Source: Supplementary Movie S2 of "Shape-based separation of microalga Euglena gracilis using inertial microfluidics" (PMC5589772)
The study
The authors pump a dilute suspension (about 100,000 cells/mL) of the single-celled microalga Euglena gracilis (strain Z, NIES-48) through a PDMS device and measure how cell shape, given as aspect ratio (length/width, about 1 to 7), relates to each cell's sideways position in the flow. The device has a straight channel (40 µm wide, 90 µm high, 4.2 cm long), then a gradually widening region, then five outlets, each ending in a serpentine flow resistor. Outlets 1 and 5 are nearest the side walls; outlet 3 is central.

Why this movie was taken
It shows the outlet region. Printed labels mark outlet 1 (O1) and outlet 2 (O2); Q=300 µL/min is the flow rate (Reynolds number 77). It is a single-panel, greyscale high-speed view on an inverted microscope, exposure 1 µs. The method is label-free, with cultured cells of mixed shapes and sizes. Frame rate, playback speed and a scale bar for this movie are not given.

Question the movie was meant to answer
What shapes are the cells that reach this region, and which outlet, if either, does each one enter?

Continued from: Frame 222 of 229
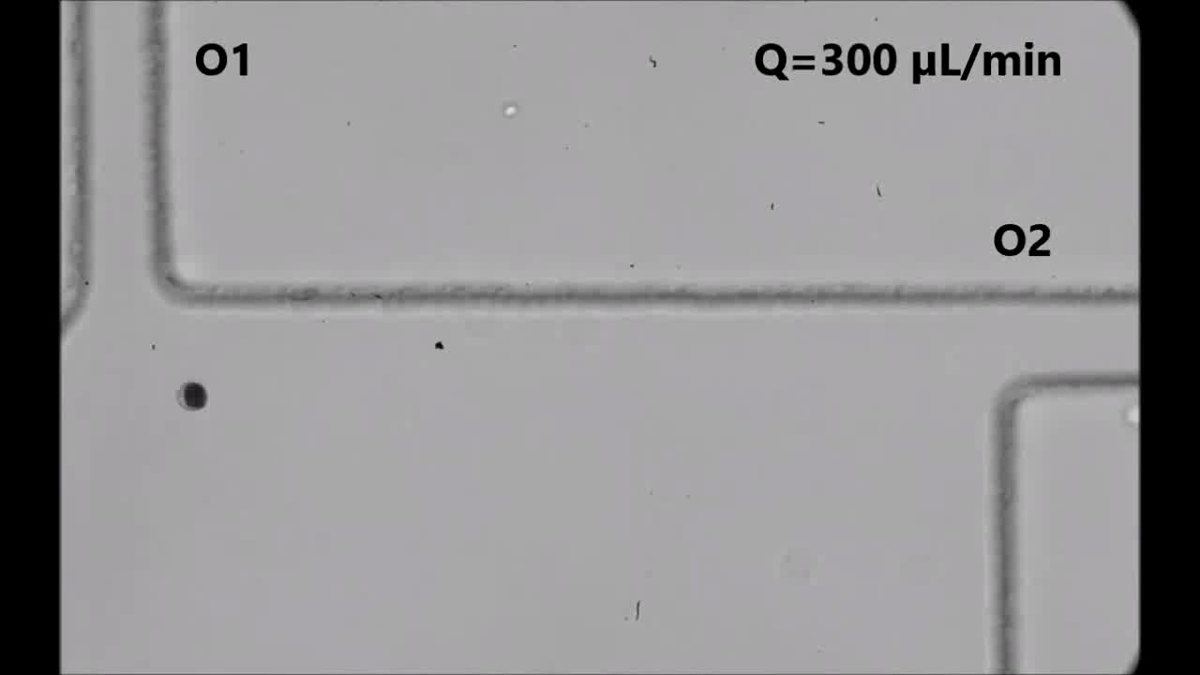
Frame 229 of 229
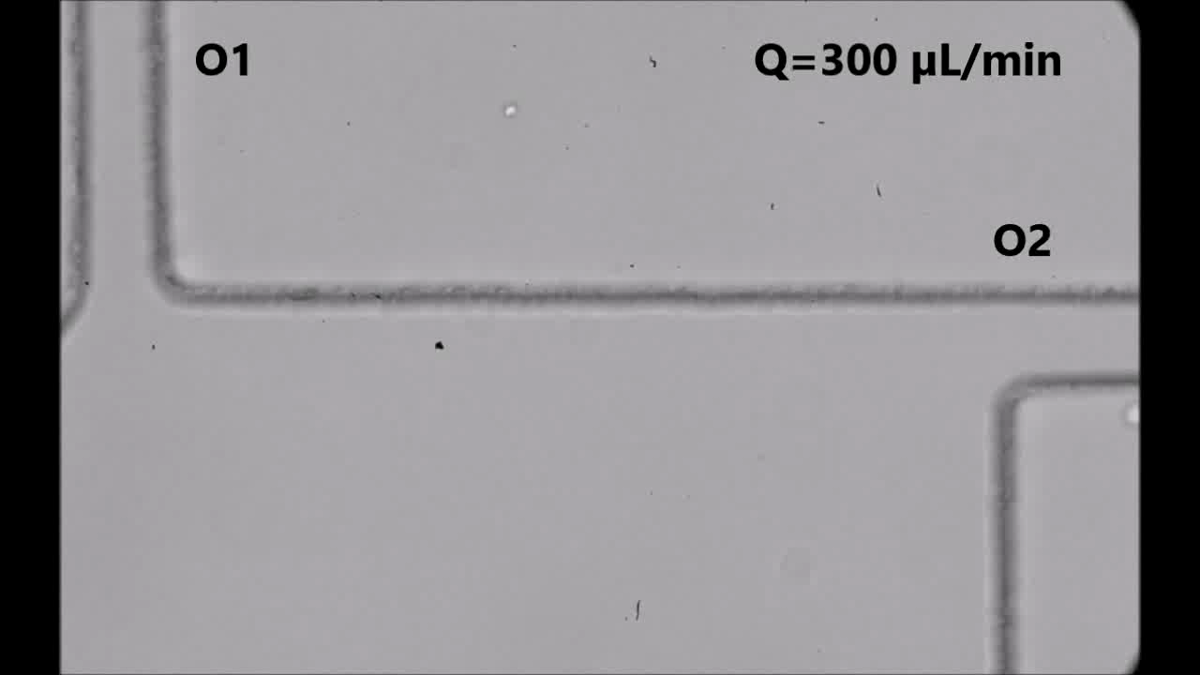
The stream feeding O1 captures the second rounded cell, so its outlet is now settled. Its step per frame roughly quadruples, from about one diameter to four, as fluid converges on the narrow mouth; it then runs down O1 only slightly to the dividing-wall side of mid-channel and is gone. There was no pause at the wall, and the plump spindle and first sphere ran closer to the divider, both supporting a stream clear of the stagnation zone. The cell stays nearly round. Its pale crescent swings from facing the side wall to partly facing down O1, the spin expected where fluid beside the divider lags that in mid-channel.

No further cell follows. Across the movie, two round cells and the plump spindle took O1, while five cells about four to four and a half times as long as wide took O2. A likely cause lies upstream. In other work, the longest dimension swept by a rotating particle largely sets its focusing position, and larger values sit nearer the channel centre, although reported *E. gracilis* positions deviate from that trend and the separate role of aspect ratio is unresolved [PMC8000912]. Eight possibly selected passages illustrate this shape-dependent sorting but cannot measure its efficiency.

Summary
A *Euglena gracilis* cell's pellicle sets its outline, which probably influences how inertial lift and shear-driven rotation position it in the channel upstream. That positioning happens out of view; here the parting streams read it out. No real time scale is given, so times are frame numbers. A plump spindle, about twice as long as wide, brakes near the split, enters O1 and appears to tumble end over end there (1–50). A slender cell, about four times as long as wide, enters O2 (61–112), overtaken by a blunter rod that enters O2 first (80–96). A rounded cell then runs into O1 while a tapered cell and a darker, longer spindle, each about four and a half times as long as wide, take O2 (122–160). Another slender cell enters O2 (171–195), and a second rounded cell enters O1 (207–226). Long cells bound for O2 turn toward their curving paths and speed up severalfold as fluid converges, with no clear pellicle reshaping. The flow, not the flagellum, carries them.

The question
Cells reaching this region range from nearly round to slender spindles about four and a half times as long as wide. Two round cells and the plump spindle took O1; five elongated cells took O2. The movie answers this clearly for the cells shown, since all eight can be followed into an outlet. Frames 46–50, 95–96, 110–112, 145–146, 156–160, 194–195 and 224–226 best show the outcomes; frame 133 shows opposite shapes in separate streams. It answers only partly for the population: eight possibly selected passages cannot give sorting purity, and neither the upstream mechanism nor outlets 3–5 are shown. The longer cells also have the greater rotational diameter, so the movie cannot separate aspect ratio from that size effect.

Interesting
First, the round cells stay round through strongly curving flow (126–160, 209–226), and the first has roughly a slender cell's volume. They may be reversibly rounded, encysting, preparing to divide or injured. I am confident of the shape, not the state. Collect O1 cells, then test viability, DNA content and recovery of the spindle form.

Second, the second round cell has a pale crescent beside its dense contents (209–226). It swings toward the down-channel end as the cell enters O1, so it marks one fixed side of the cell. It could be cytoplasm without chloroplasts and paramylon, or a gap beneath a mucilage or cyst envelope. Confidence in its identity is low. Test with chlorophyll fluorescence and envelope and membrane stains.

Third, the plump spindle seems to tumble beside the wall of O1 (45–49): its narrower tip trails, swings toward mid-channel, then leads. The long cells, which enter O2, show no such flip before leaving view. Wall shear on a body close to the divider is the likely cause, but this is one cell over a few frames, partly in the wall's shadow. Film longer stretches of both outlets faster, with the flagellar end labelled, comparing live with immobilised cells.

